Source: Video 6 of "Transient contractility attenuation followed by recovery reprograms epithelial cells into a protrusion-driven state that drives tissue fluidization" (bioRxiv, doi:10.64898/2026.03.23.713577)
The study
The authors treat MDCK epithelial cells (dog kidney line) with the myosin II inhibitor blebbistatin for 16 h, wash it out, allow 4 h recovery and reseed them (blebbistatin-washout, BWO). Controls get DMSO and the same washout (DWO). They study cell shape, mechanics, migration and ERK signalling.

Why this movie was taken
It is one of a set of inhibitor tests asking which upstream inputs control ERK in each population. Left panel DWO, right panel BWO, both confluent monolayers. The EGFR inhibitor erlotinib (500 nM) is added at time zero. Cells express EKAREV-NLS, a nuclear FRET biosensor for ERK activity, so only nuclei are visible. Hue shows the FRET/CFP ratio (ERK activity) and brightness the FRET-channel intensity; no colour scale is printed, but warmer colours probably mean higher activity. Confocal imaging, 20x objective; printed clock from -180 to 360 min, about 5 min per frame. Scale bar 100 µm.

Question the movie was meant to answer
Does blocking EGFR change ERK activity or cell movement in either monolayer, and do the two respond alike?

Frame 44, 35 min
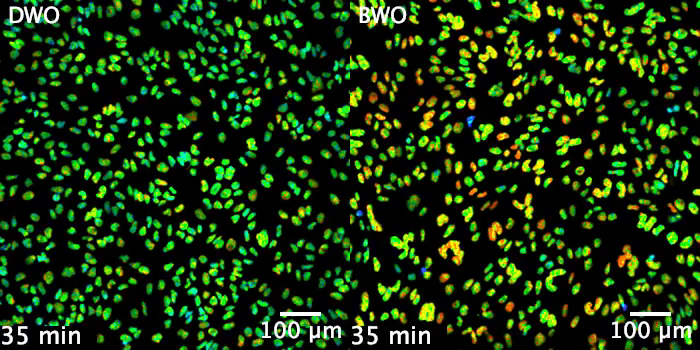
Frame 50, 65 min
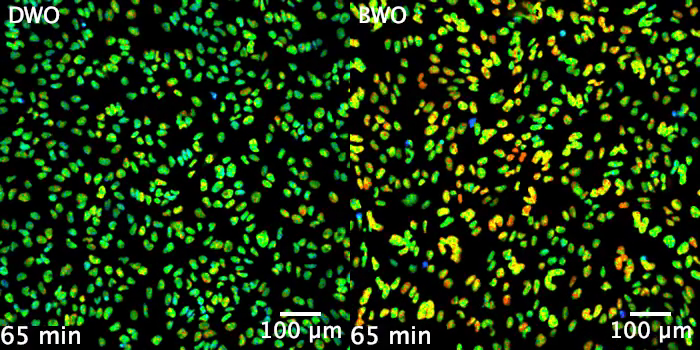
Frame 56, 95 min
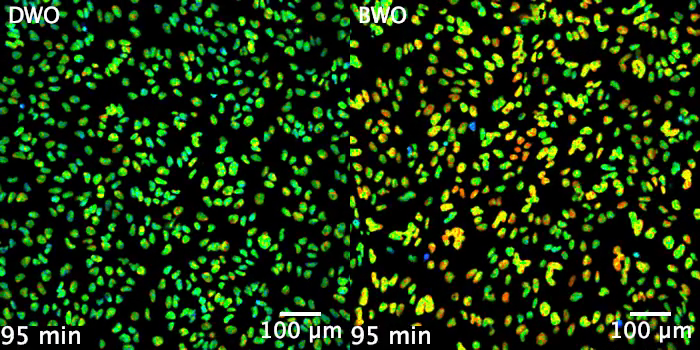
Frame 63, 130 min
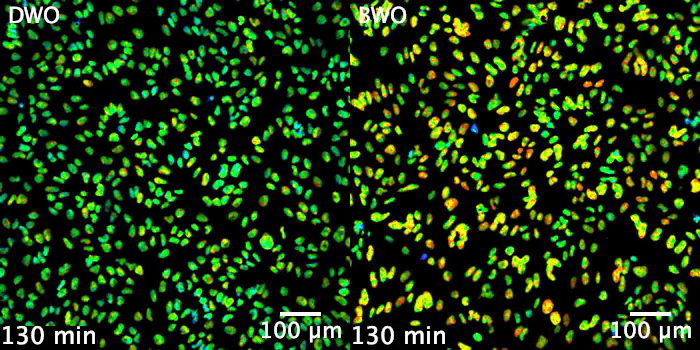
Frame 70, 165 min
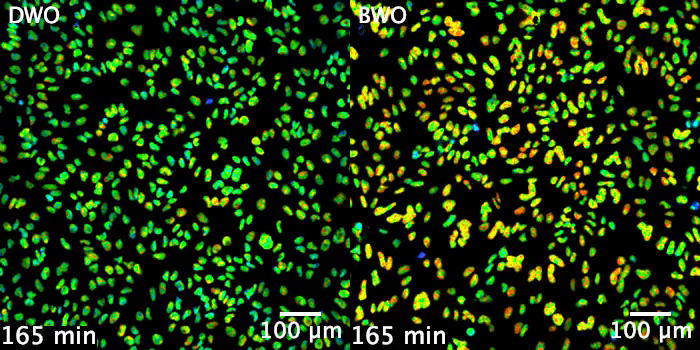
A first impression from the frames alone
Acute EGFR block removes most DWO ERK activity but leaves BWO ERK high and fluctuating for six hours. Seen: DWO ratios fall gradually from 5 min, are mostly low by 20-35 min and stay low. BWO keeps many intermediate and high nuclei to 360 min, and single nuclei still switch on and off. Known: erlotinib blocks the EGFR kinase, and ERK can also be driven by other receptors or integrin-Src. Inference: a transient loss of myosin II activity has left the cells with a different dominant ERK input. The companion glumetinib movie, in which BWO ERK falls over about 30 min, makes the HGF receptor the leading candidate. Equal receptor block in the two sheets is not shown.

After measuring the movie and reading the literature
EGFR block quiets control cells, not blebbistatin-washout cells
Blocking the EGF receptor quickly lowers ERK activity in ordinary kidney epithelial cells, but only slightly lowers it in cells that earlier had myosin II switched off for 16 hours; the authors plot and report this themselves.

Several tests that the mechanism needs cannot be run on a movie: phospho-EGFR in both sheets, a dose series, both drugs together, and vehicle addition. What follows is one field per condition.

Confluent MDCK sheets keep a moderate, fluctuating ERK signal. The first reader saw EGFR block remove it in control cells (DWO) but not in cells recovered from blebbistatin (BWO). The pixels agree. In DWO, 244 of 300 tracked nuclei fall by more than 0.06 in nominal FRET ratio, against 22 of 306 and 30 of 298 at sham times; in BWO 64 of 234 do. The DWO fall takes about 20 min and lasts to 360 min. DWO nuclei slow by about a fifth; BWO nuclei do not. Brightness is steady and the splice at frame 37 hides no long gap.

Three details go against the simple story. BWO is not untouched: it dips by about 0.03 within one frame, more of its cells fall than at sham times, and its fluctuation shrinks by about 30%. A DWO sheet given glumetinib shows the same dip and a similar shrinkage, so I infer mainly an addition effect or drift, but the responding wells lack the step and the point stays open. DWO fluctuation partly returns late. And clean switching of single nuclei is close to display noise.

The glumetinib movie is the mirror image: 144 of 185 BWO nuclei fall, 58 of 285 DWO nuclei do. BWO sheets are sparser, here and in Fig S4C, but at matched local density the contrast remains: -0.092 (n=83) against -0.041 (n=66). The simplest reading is that MET has replaced EGFR as the main ERK input in BWO. What is seen is drug sensitivity; the receptor switch, and myosin II loss as its cause, are inferred.

The finding is not new. The paper reports -6.2% and -2.0% for erlotinib, the reciprocal result and higher membrane pHGFR, plots them in Fig 5 and Fig S5, and draws the same conclusion. Nearest independent work that I opened is PMC5988836, where Wnt state shifts intestinal ERK between ErbB2 and EGFR. What is left is small: single-cell BWO fluctuation largely survives erlotinib and mostly collapses under glumetinib, also in cells matched for mean level. The observation is real, well measured by its authors, and already in the source.

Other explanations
1. Incomplete EGFR block in BWO. For: one dose, no phospho-EGFR found. Against: a MET inhibitor alone lowers 144/185 BWO nuclei. About 10-15%; untested.
2. EGFR and MET both feed BWO ERK, MET dominating or compensating. For: 64/234 fall, partial recovery between 15 and 210 min. Against: glumetinib alone removes most of the fall seen with MEK inhibition. About 20%, overlapping with the main reading; needs both drugs together.
3. Off-target glumetinib, with Src, integrin or another kinase as the true input. For: 10 uM. Against: raised pHGFR. About 10%; untested.
4. Lower density in BWO. For: BWO is less dense in this movie (361 vs 421 nuclei) and in the paper (Fig S4C, p=0.0218). Against: the contrast remains at matched local density. Note against my use of density: in Video 5 response does correlate with it (DWO rho 0.18, p=0.02; BWO -0.27, p=0.003), but weakly and in opposite directions. About 5%; longer-range or earlier density effects remain possible.
5. Display artefact for the main contrast: under 3% (flat brightness, opposite results for two drugs). For the small immediate BWO dip: about 60%.

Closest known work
Nearest, opened: the source paper 10.64898/2026.03.23.713577, same finding, same interpretation. It cites its ref 52 for HGFR-dependent leaders and EGFR-dependent followers in MDCK; search did not return that paper, so I know it only through the source.
PMC5988836 (opened), nearest independent paper: intestinal ERK has an ErbB2-driven sustained mode and an EGFR-driven pulse mode, and Wnt activation shifts the balance; erlotinib lowers basal ERK in CHIR99021-treated but not control mice. Same kind: cell state sets which receptor drives ERK, read by EKAREV. Differs: tissue, receptors, trigger.
PMC8548211 (opened): MDCK ERK waves need EGFR ligands and EGF loss lowers basal ERK. It also reports basal ERK NOT lowered in EGFR knockouts (dEGFR), unlike acute erlotinib here. No HGF or blebbistatin.
PMC12377714 (opened): EGFR-Ras waves; leaders and followers move differently. No HGF passage found.
PMC4359546 (opened): cites HGF blocking EGFR kinase in tumour lines. PMC4941313 (abstract only): HGF lowers gefitinib sensitivity through MET.
Left as new: only the per-cell fluctuation measurement, one field per condition.

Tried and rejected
Hidden time gap at the splice: rejected, 0.73 px against 0.80 for a normal BWO frame. Bleaching or focus: brightness flat. Local density as the cause: rejected within these fields. Fluctuation loss as a floor effect of lower mean: not supported at matched level. BWO fluctuation wholly unaffected by erlotinib: rejected, my first wording was too strong. A resistant/sensitive mix of BWO cells: not separable, since high cells fall more at sham times too. One addition artefact common to all wells: rejected in that form, responders show no step at frame 37. CK-666 as vehicle control: weak, other session and strong BWO response. Searches for blebbistatin or myosin-linked receptor switching found no prior report in open PMC abstracts.

